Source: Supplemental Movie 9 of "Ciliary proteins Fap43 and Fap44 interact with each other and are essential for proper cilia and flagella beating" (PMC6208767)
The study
The authors delete genes for ciliary proteins in the ciliate Tetrahymena thermophila and compare swimming and cilia beating. Besides FAP43 and FAP44, they disrupt DYH6 and DYH7, which encode the two heavy chains of the two-headed inner dynein arm I1.

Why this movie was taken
It belongs to the set recording freely swimming populations. The cells are most likely DYH6coDel mutants (part of DYH6 deleted) transformed with an approximately 3 kb PCR fragment spanning the deleted sequence, as a test of targeting specificity. It could instead be another strain of this set, such as the DYH7coDel mutant. Single panel; no fluorescent marker is described, and cells appear bright on a dark background. Swimming paths in the paper were recorded for 3.2 s with a video camera; the movie's frame interval and playback rate are not stated. No clock or scale bar is visible in the frames supplied.

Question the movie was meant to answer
How do cells of this strain swim, in speed and path?

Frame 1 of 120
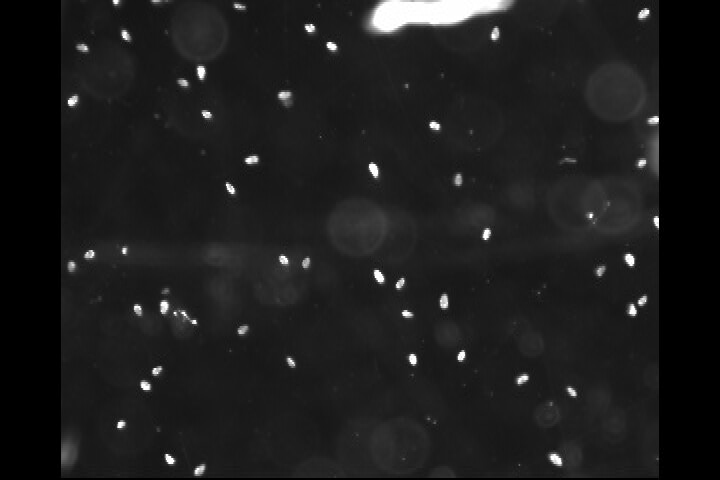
Each bright oval is a single *Tetrahymena* cell, seen by light scattered from its body and the granular contents inside; its cilia are too fine to resolve here. Hundreds of cilia in lengthwise rows normally drive the cell. In each axoneme, dynein arms use ATP to slide neighbouring doublet microtubules: outer arms mainly set beat frequency, while inner arms, including two-headed I1, shape the bend. Coordinated, slightly oblique power strokes push the cell forward while it rotates on its long axis, giving a helical path, right-handed in *T. thermophila* [PMC8531007].

DYH6 and DYH7 encode the two I1 heavy chains. If this is the DYH6coDel strain given the PCR fragment, the movie asks whether its cells swim like I1-deficient cells or have regained motility, perhaps through repair of DYH6. In *Chlamydomonas*, cells with defective I1 swim slowly, and the I1-lacking mutant ida1 bends its flagella with smaller amplitude [PMC11656769].

At this moment several dozen cells are dispersed through the medium with their long axes pointing many ways, so the population shows no common heading. Most keep the compact oval shape of intact cells, and one irregular profile could be two overlapping or attached cells. Their sharp outlines show little travel during the exposure, but without its duration, one frame cannot reveal speed, path or which cells are swimming.

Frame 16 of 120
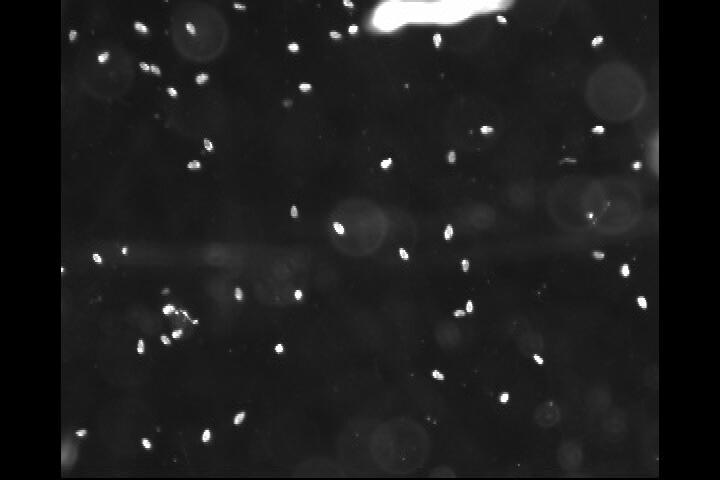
The cells are actively swimming: neighbours travel in different directions, largely along their own long axes, so cilia rather than a shared current must be driving them. At this scale viscosity stops a cell almost at once when its cilia stop, so steady progress means continuous dynein-powered beating. Typical cells cover about three body lengths, and the fastest four to five on nearly straight paths.

Steering varies as well as speed. At least six lone cells bend sharply between about frames 6 and 14, swinging their heading by roughly 60 to 140 degrees within a few frames. One at the lower right slows to a halt and leaves almost the way it came. A brief, partial reversal of the cilia could do this; so could uneven beating around the body, or a cell turning toward the viewing axis. A cell beside the debris pivots almost in place, perhaps because it is held there. Two cells cross paths and keep their headings, possibly at different depths.

The irregular profile noted earlier was a cell overlapping a dim object; it turns and leaves the object behind. These cells are clearly motile, but without a frame interval or control, neither rescue nor an I1 defect can be inferred.

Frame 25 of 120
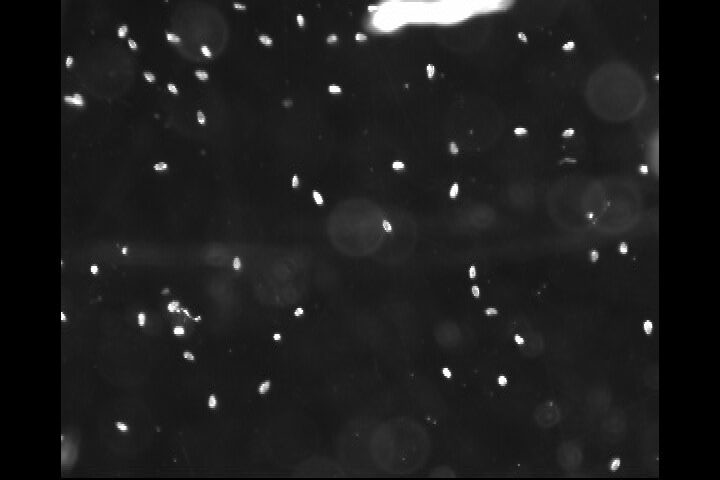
Most cells hold a steady forward stroke. Typical swimmers gain about two to three body lengths here, close to the per-frame pace of the previous interval, and their paths stay nearly straight. Across each cell, the cilia must therefore be pushing in a balanced way, without frequent stops or reversals.

Two cells below the centre meet almost head-on, overlap briefly, then appear to continue past each other with no backing up. In ciliates, a firm bump at the front can let in calcium and reverse the cilia; the absence of visible reversal suggests they passed at different depths or only brushed.

A minority turn without travelling: one near the right edge swings its long axis through roughly a right angle almost in place, probably because its cilia push unequally around the body. Two cells by the debris also barely move, while a neighbour swims clear. Rounder, slow-looking cells may be swimming toward or away from the camera, so their speed is underestimated.

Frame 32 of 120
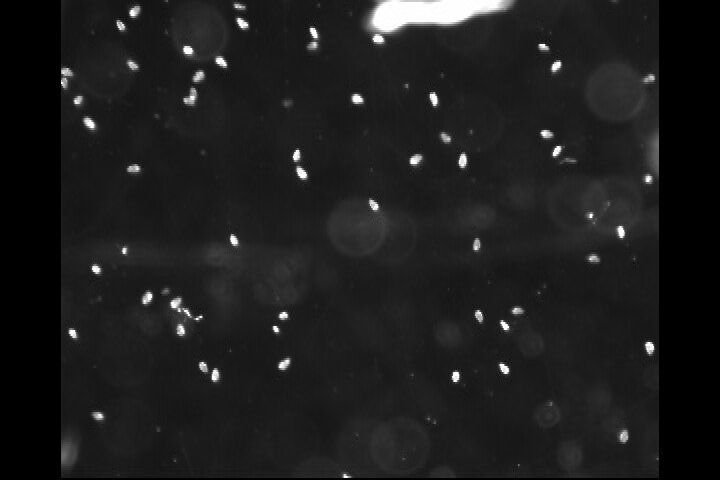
The swimmers keep their cilia beating forward, and typical cells gain roughly two body lengths, so the per-frame pace is about unchanged. The two cells that met head-on are now clearly separating, each still on its original heading, which strengthens the case that their contact triggered no ciliary reversal.

Several advancing cells rock as they go: the upward-moving member of that pair tilts to one side and returns almost upright, while the cell beside the central halo becomes more upright, then more tilted. Such wobble probably reflects the helical swimming expected from oblique power strokes, although axial rotation itself is unresolved. Other cells curve gently.

A few cells turn without travelling. One near the right side swings its long axis through a wide angle almost on the spot, and one of the two cells at the debris reorients while remaining there. Its cilia probably still beat while adhesion holds the cell. Such pivoting therefore need not mean defective dynein.

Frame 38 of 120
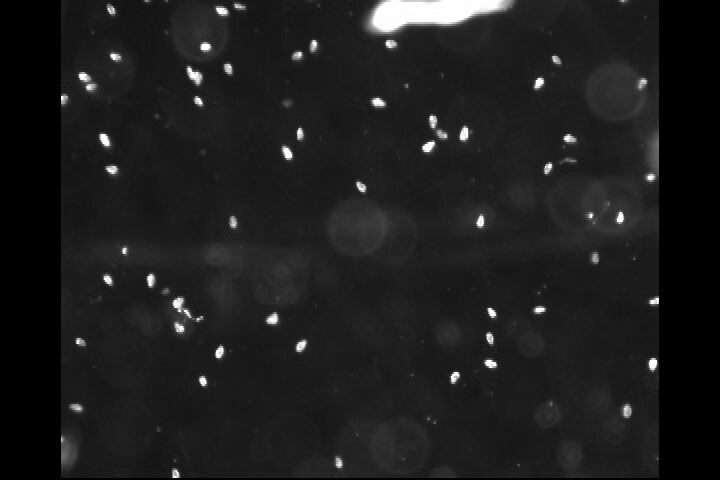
The cells sustain their forward beat: typical swimmers gain about one and a half body lengths, so the pace is still about a quarter of a length per frame. Two pairs, one below the debris and another lower right of centre, pass in opposite directions at close range, and no member stops or backs up. Neighbours' flow fields can nudge a cell, but without a firm frontal bump no calcium-triggered ciliary reversal would be expected.

The cell leaving the central halo again becomes more upright, then tilts back. Such repeated rocking fits a helical path better than a single steering turn, though its period and the cell's rotation remain unresolved.

Two cells barely travel yet swing their long axes, one from crosswise to nearly upright and another farther down through a wide angle. Their cilia are therefore probably still generating force, but unevenly or against a tether. Both debris-associated cells remain held, so adhesion still confounds any comparison of motility.

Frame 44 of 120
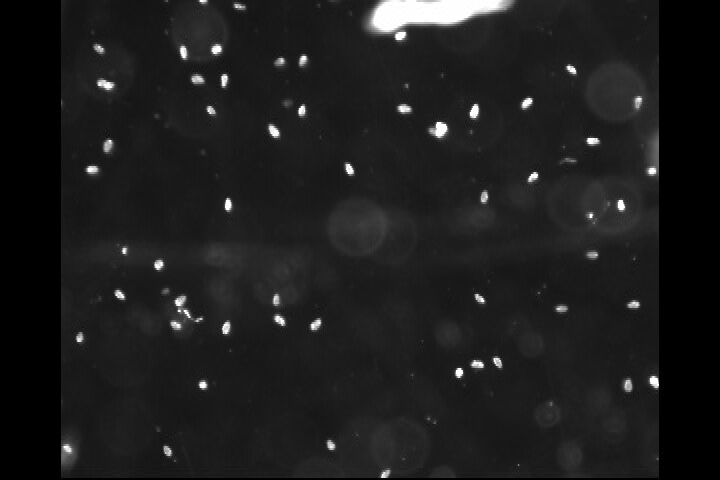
The cells keep their cilia in forward beat, and typical swimmers again gain about one and a half body lengths, so the pace has not slowed. Close meetings do not disrupt this: left of centre, what looked like one broad cell separates into two full-sized swimmers, one going upward and the other edging down. They were probably overlapping at different depths; splitting cleanly this fast makes division an unlikely explanation. Another overlapping pair near the upper left also separates.

Three cells above centre now converge into one compact shape. The upper and lower members move together while the dimmer one slips past, with no obvious recoil. Whether they touch or only overlap will be clearer once they leave; a firm bump at the front could still trigger ciliary reversal.

A few cells still turn nearly in place, including one at the right that swings from upright to crosswise. It has turned in the same sense, counterclockwise, since the first frames, so the motion is a slow spin. The debris-held pair keeps shifting orientation, so their cilia probably still beat against the attachment.

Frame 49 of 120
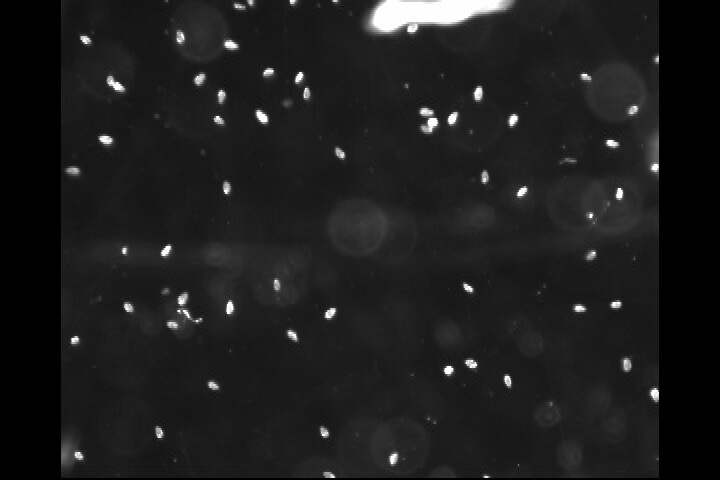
The swimmers keep up their forward ciliary stroke, typically gaining a little over one body length in this shorter interval, so the pace is close to before. The three cells that converged above centre resolve into separate outlines. One heads up and to the right at ordinary speed, while the other two drift more slowly the other way, with no obvious recoil. Overlap at different depths therefore looks more likely than a hard collision, although brief contact could still have slowed the laggards. A fourth cell has now swum in beside them.

Near the upper left, a two-lobed body moves and turns as a unit. It could be a dividing cell, a mating pair or two overlapping swimmers; continued joint travel would argue against chance overlap.

At the lower right, two cells approach almost head-on, offering another chance to see a reversal. The nearly stationary cell at the right swings from crosswise to oblique, so its cilia probably still exert torque without producing travel.

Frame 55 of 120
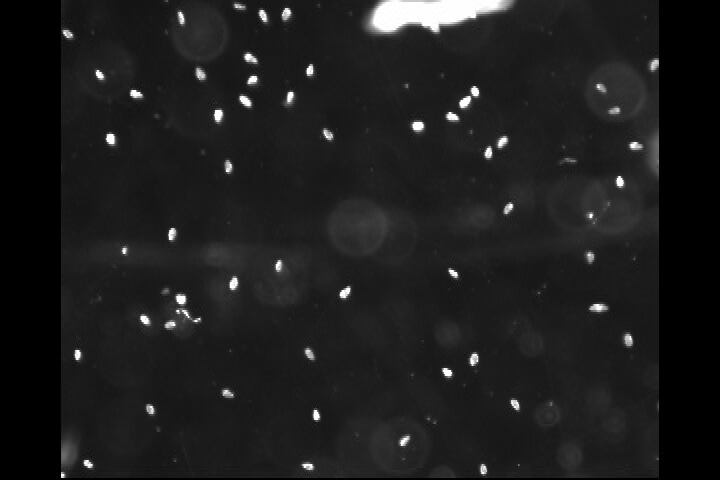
The cells keep swimming forward at an unchanged pace, about one and a half body lengths here, and most close meetings are proving to be crossings. At the lower right, the two head-on cells close in at a steady rate, their outlines coincide almost completely, then lengthen again. Two bodies cannot occupy one space, so they probably lie at different depths, and no frontal bump triggered calcium-driven ciliary reversal. Their separation should show whether both keep their headings.

The two-lobed body near the upper left splits into two full-sized swimmers leaving in opposite directions, so it was neither a dividing cell nor a mating pair. Both had entered it heading the same way, so one has swung its heading through more than a right angle while they overlapped. Contact may have turned it, though a chance steering turn is possible.

In the cluster above centre, one cell swims out to the right, while the other two merge into one compact, bright outline that drifts slowly left. Overlap or contact between them is still unresolved. The debris-held pair and the nearly stationary cell at the right change tilt but gain almost no distance, so their cilia probably still exert torque.

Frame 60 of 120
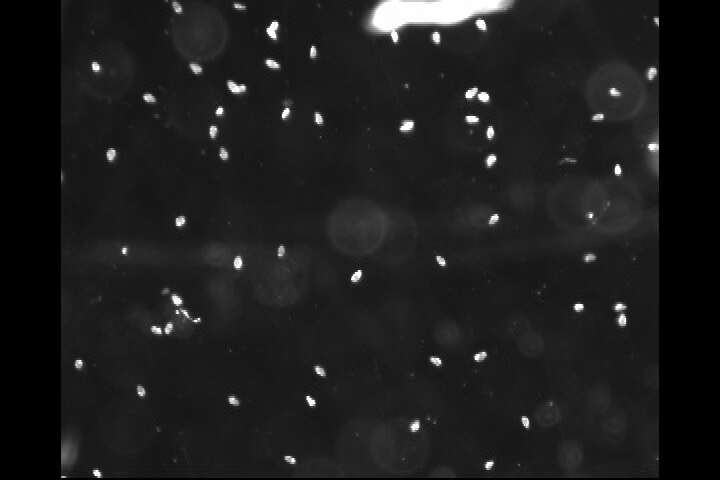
The head-on pair at the lower right separates into two swimmers, each having gained about one and a half body lengths on its original heading. Neither stopped or backed up, so the meeting was a crossing at different depths and did not trigger ciliary reversal. The population keeps the same forward pace.

A cell below and right of the central halo changes its behaviour. It has been turning and pausing since the early frames; now it sets off along a steady course at about a quarter of a body length per frame, as fast as its neighbours. Its slow turning was therefore a passing state, and a permanent dynein defect or a lasting tether cannot explain it.

More crossings follow. Near the upper left, a compact body splits within a few frames, so it was two overlapping cells. Just above them, two swimmers converge into a two-lobed outline, whose outcome is still open.

The merged outline above centre remains single and drifts left by less than a body length, so the two may be attached or swimming together. The stationary cell at the right turns on counterclockwise from upright to crosswise without advancing, so its cilia probably still exert torque. A free swimmer closes in on the debris-held pair.

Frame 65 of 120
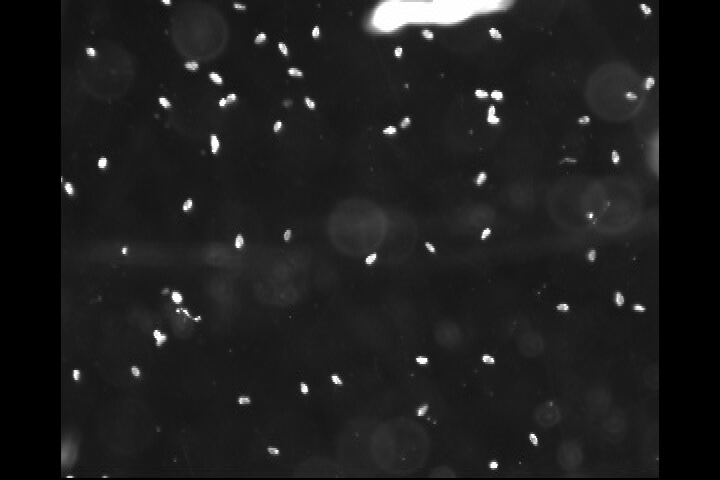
The population keeps its forward ciliary beat, with typical swimmers gaining a little over one body length, and the joined outlines are again resolving into independent cells. The compact body above centre lengthens and then opens into two ovals. One cell edges left while the other stays almost in place, so my suggestion that they might be attached or swimming together now looks wrong. Their slow parting is better explained by low speed, or by swimming partly along the viewing axis.

The open two-lobed outline near the upper left also splits, one cell heading up and left and the other down, with no visible reversal. In the right-hand cluster, two swimmers converge into an L-shaped outline that is still unresolved.

A cell that had been swimming away from the large bright object at the top slows, swings its long axis through crosswise and starts back up and to the left. It turns with no neighbour near it, so contact with another cell is not required for such a turn.

The nearly stationary cell at the right keeps turning in the same sense, from crosswise on toward upright. A one-way spin suggests a lasting imbalance of thrust around the body, or a cell pivoting on an attachment. Beside the debris, two cells merge into one outline, so contact there cannot yet be told from overlap.

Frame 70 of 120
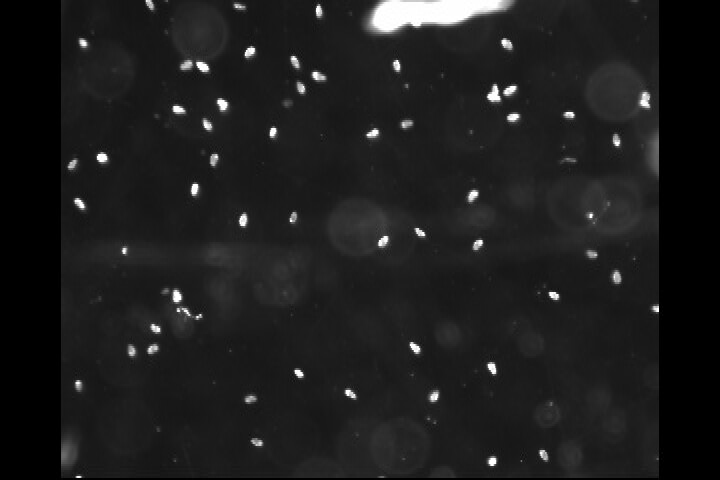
The cells keep up a forward stroke at about the same pace, typical swimmers gaining 1 to 1.5 body lengths, and crowding still provokes no visible ciliary reversal. In the right-hand cluster, the L-shaped outline parts: one cell leaves to the right, while the other swims up and overlaps a neighbour. Near the upper left, an elongated body splits into swimmers heading up and down, so it was another crossing, while two cells just above it merge into one compact outline.

Below the debris, the merged outline opens into two cells, which rules out lasting attachment. The cell at the debris's upper end stays put and probably remains held.

The nearly stationary cell at the right reaches crosswise again, completing a half turn in about eleven frames, still counterclockwise. It has now made about two full turns since the start with almost no travel, so it spins steadily in place. Thrust that is stronger on one side, or a pivot on an attachment, could do this.

The swimmer that turned back toward the large bright object at the top has reached its edge; if it strikes it, reversal might follow.

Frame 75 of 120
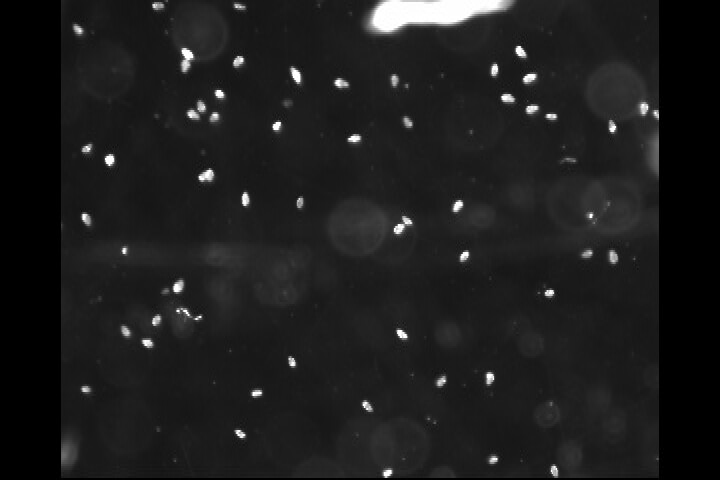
The cells keep their cilia in forward beat at an unchanged pace, typically gaining about one and a half body lengths, and further crossings resolve without visible reversal. Near the upper left, the compact outline opens into two cells leaving upward and downward, so it was an overlap rather than an attachment. The overlapping pair in the right-hand cluster also parts, one cell going up and the other edging right.

New encounters are forming. Upper left of centre, two cells approaching from above and below merge into one elongated outline. Farther down, another opposing pair becomes two-lobed, while two swimmers beside the central halo close until they touch in projection. Contact or depth separation is undecided for all three.

The cell at the debris's upper end tilts and shifts almost a body length away, so my reading that it is firmly held now looks weaker; it may be loosely tethered or leaving. The swimmer at the bright object is lost in its glare, so its response cannot be judged.

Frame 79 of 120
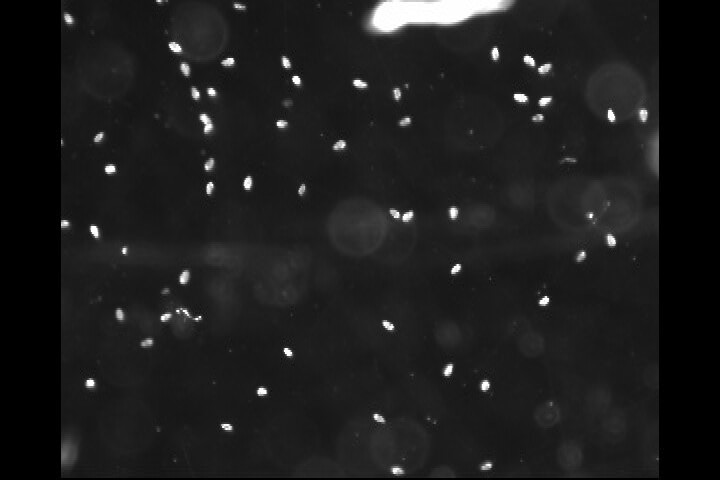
The cells hold their forward ciliary stroke, typical swimmers gaining about one body length over this short interval, and all three open encounters resolve without visible reversal. The elongated outline and the two-lobed one below it each open into two swimmers moving apart, one up and one down, at ordinary speed. Beside the central halo the two cells overlap, slide past each other and emerge with a gap between them. Steady progress through overlap favours different depths, or at most a glancing brush; a firm frontal bump should have made a cell back up.

The cell that had been at the debris's upper end keeps moving away, so it is more likely leaving than tethered, while another swimmer reaches the debris.

One cell above the halo swings its axis through crosswise to the opposite tilt, with almost no travel. Unequal ciliary force could do this, but so could a helical swimmer seen nearly end-on, with no tether or defect.

Farther left, two swimmers newly converge into a two-lobed outline.

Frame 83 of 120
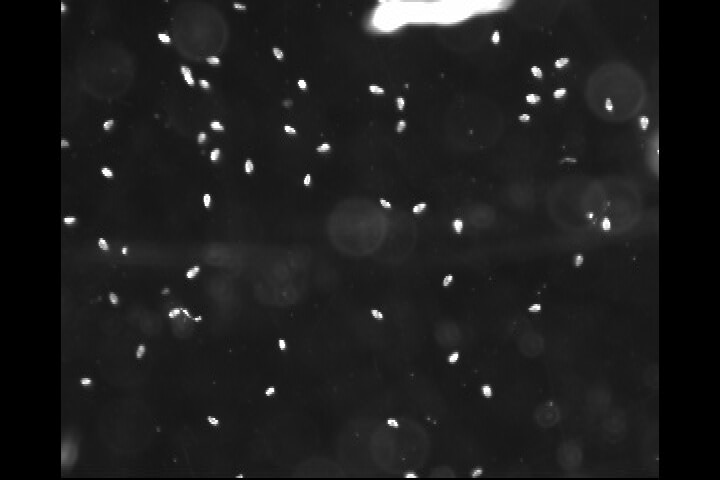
The cells keep up a forward ciliary beat, with typical swimmers gaining about one body length, so there is still no sign of stopping. The central-halo pair swims apart on opposite diagonals, and the cells of the right-hand cluster disperse on independent headings, as expected of cells each driving itself.

The two-lobed outline at the left also opens into two cells, but slowly: one edges right, the other left and down. Neither backs up along its path, so this fits another overlap, with both perhaps swimming partly along the viewing axis. Just above them, two cells close head-on and merge into one elongated outline, whose outcome is open.

What is probably the same slow cell above the halo keeps turning, from near crosswise to almost upright, with little travel. A steep helical path or unequal ciliary force remains possible.

The swimmer reaching the debris now merges with it in projection. No reversal shows, but contact is unproven.

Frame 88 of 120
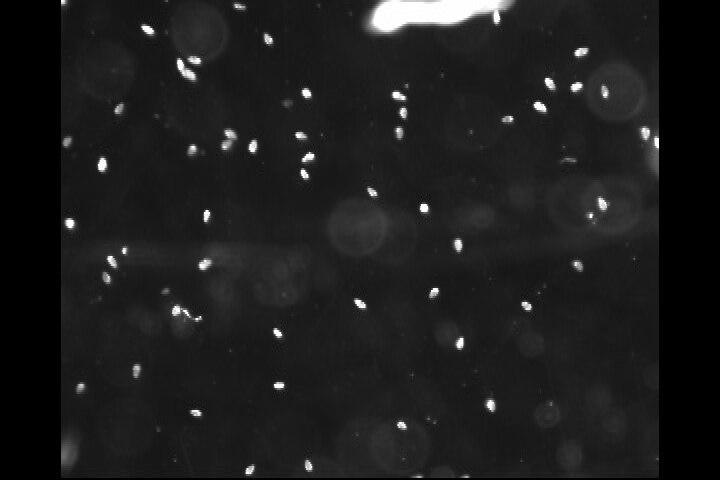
The cells keep their cilia in forward beat, and freely travelling ones gain about one to one and a half body lengths, so the pace is unchanged. The right-hand cluster spreads further.

The head-on merger near the upper left is still unresolved: its outline shortens, a dimmer neighbour draws in, and the joined shape ends in two angled lobes. Angled cells may be overlapping or touching, but none visibly backs up. Just below, two cells converge into an angled pair, and farther left two swimmers approach from above and below at ordinary speed, a fresh test for reversal.

The right-hand swimmer of the central-halo pair, until now moving at full speed, comes almost to rest within about three frames while its outline shrinks from oval to nearly round. It is probably pivoting through the viewing axis. A stop this abrupt would fit the start of an avoidance turn, though swimming toward or away from the camera would also hide travel.

The swimmer that merged with the debris has nearly stalled, with no reversal. This makes contact or adhesion more plausible than a simple crossing. Another cell reaches the edge of the bright object, its response still open.

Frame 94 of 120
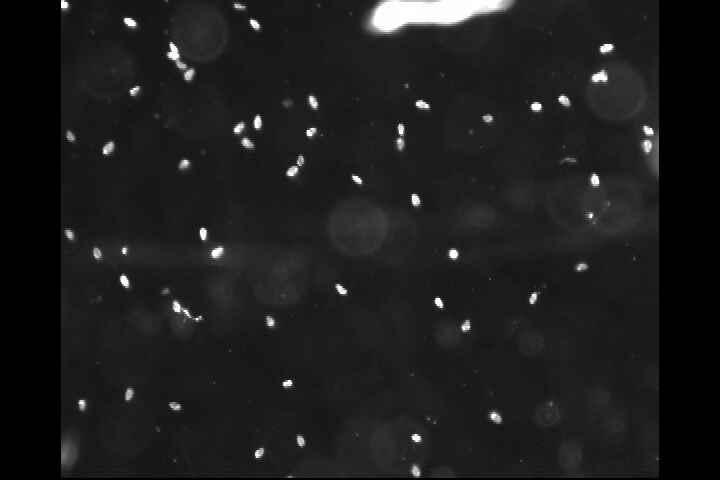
The cells keep their cilia in forward beat at about the same pace, typical swimmers gaining about one and a half body lengths, and three close encounters resolve without visible reversal. The angled pair near the upper left merges and reopens as two separate swimmers. To its right, another pair overlaps, then emerges with one cell heading down and left and the other up. The two cells that approached at the far left pass side by side and continue, one up and one down.

The head-on group is stretching into a chain: its upper end advances up and left while the lower cell barely moves. Drawing apart argues against firm attachment, but the links have not parted.

The halo swimmer that looked round is oval again but now heads up and left, more than a right angle from its former course, so it stopped and turned. A second lone cell, below and right of the halo, swims down at full speed, then halts by about frame 92 and begins to shift back with its long axis still upright. Both resemble avoidance turns, in which ciliates briefly reverse their cilia; the beat itself is not resolved.

The debris-associated cell still only tilts, as expected if it is adhering. The swimmer at the bright object disappears there, so its response is unknown.

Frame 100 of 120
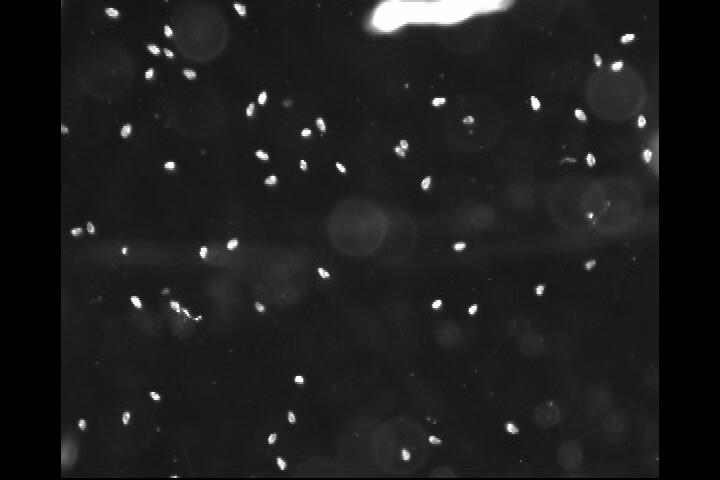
The cells keep their cilia in forward beat, and typical swimmers gain about one to two body lengths, close to the earlier pace. The chain near the upper left comes apart: its bright upper end turns out to be two cells, one leaving upward and one to the left, while a smaller cell follows up and left. This rules out lasting attachment between them, and none visibly reverses. The lowest member stays behind, swinging from oblique through upright to the opposite tilt. It could be swimming partly along the viewing axis or pushing unequally around its body.

The two-lobed outline near the right-hand halo opens into separate swimmers, and a pair at the right edge parts upward and downward, further evidence for independent crossings.

The lone cell below and right of the central halo that had halted now retreats about half a body length, looks briefly round, then lies crosswise. A neighbour below it also stops, pivots through a round outline and heads off to the left. Halt, short retreat and new heading match a brief avoidance reaction, but pivoting through the viewing axis could mimic the retreat. The debris-associated cell gains no distance, which favours adhesion. Above the central halo, two cells close into one angled outline, still unresolved.

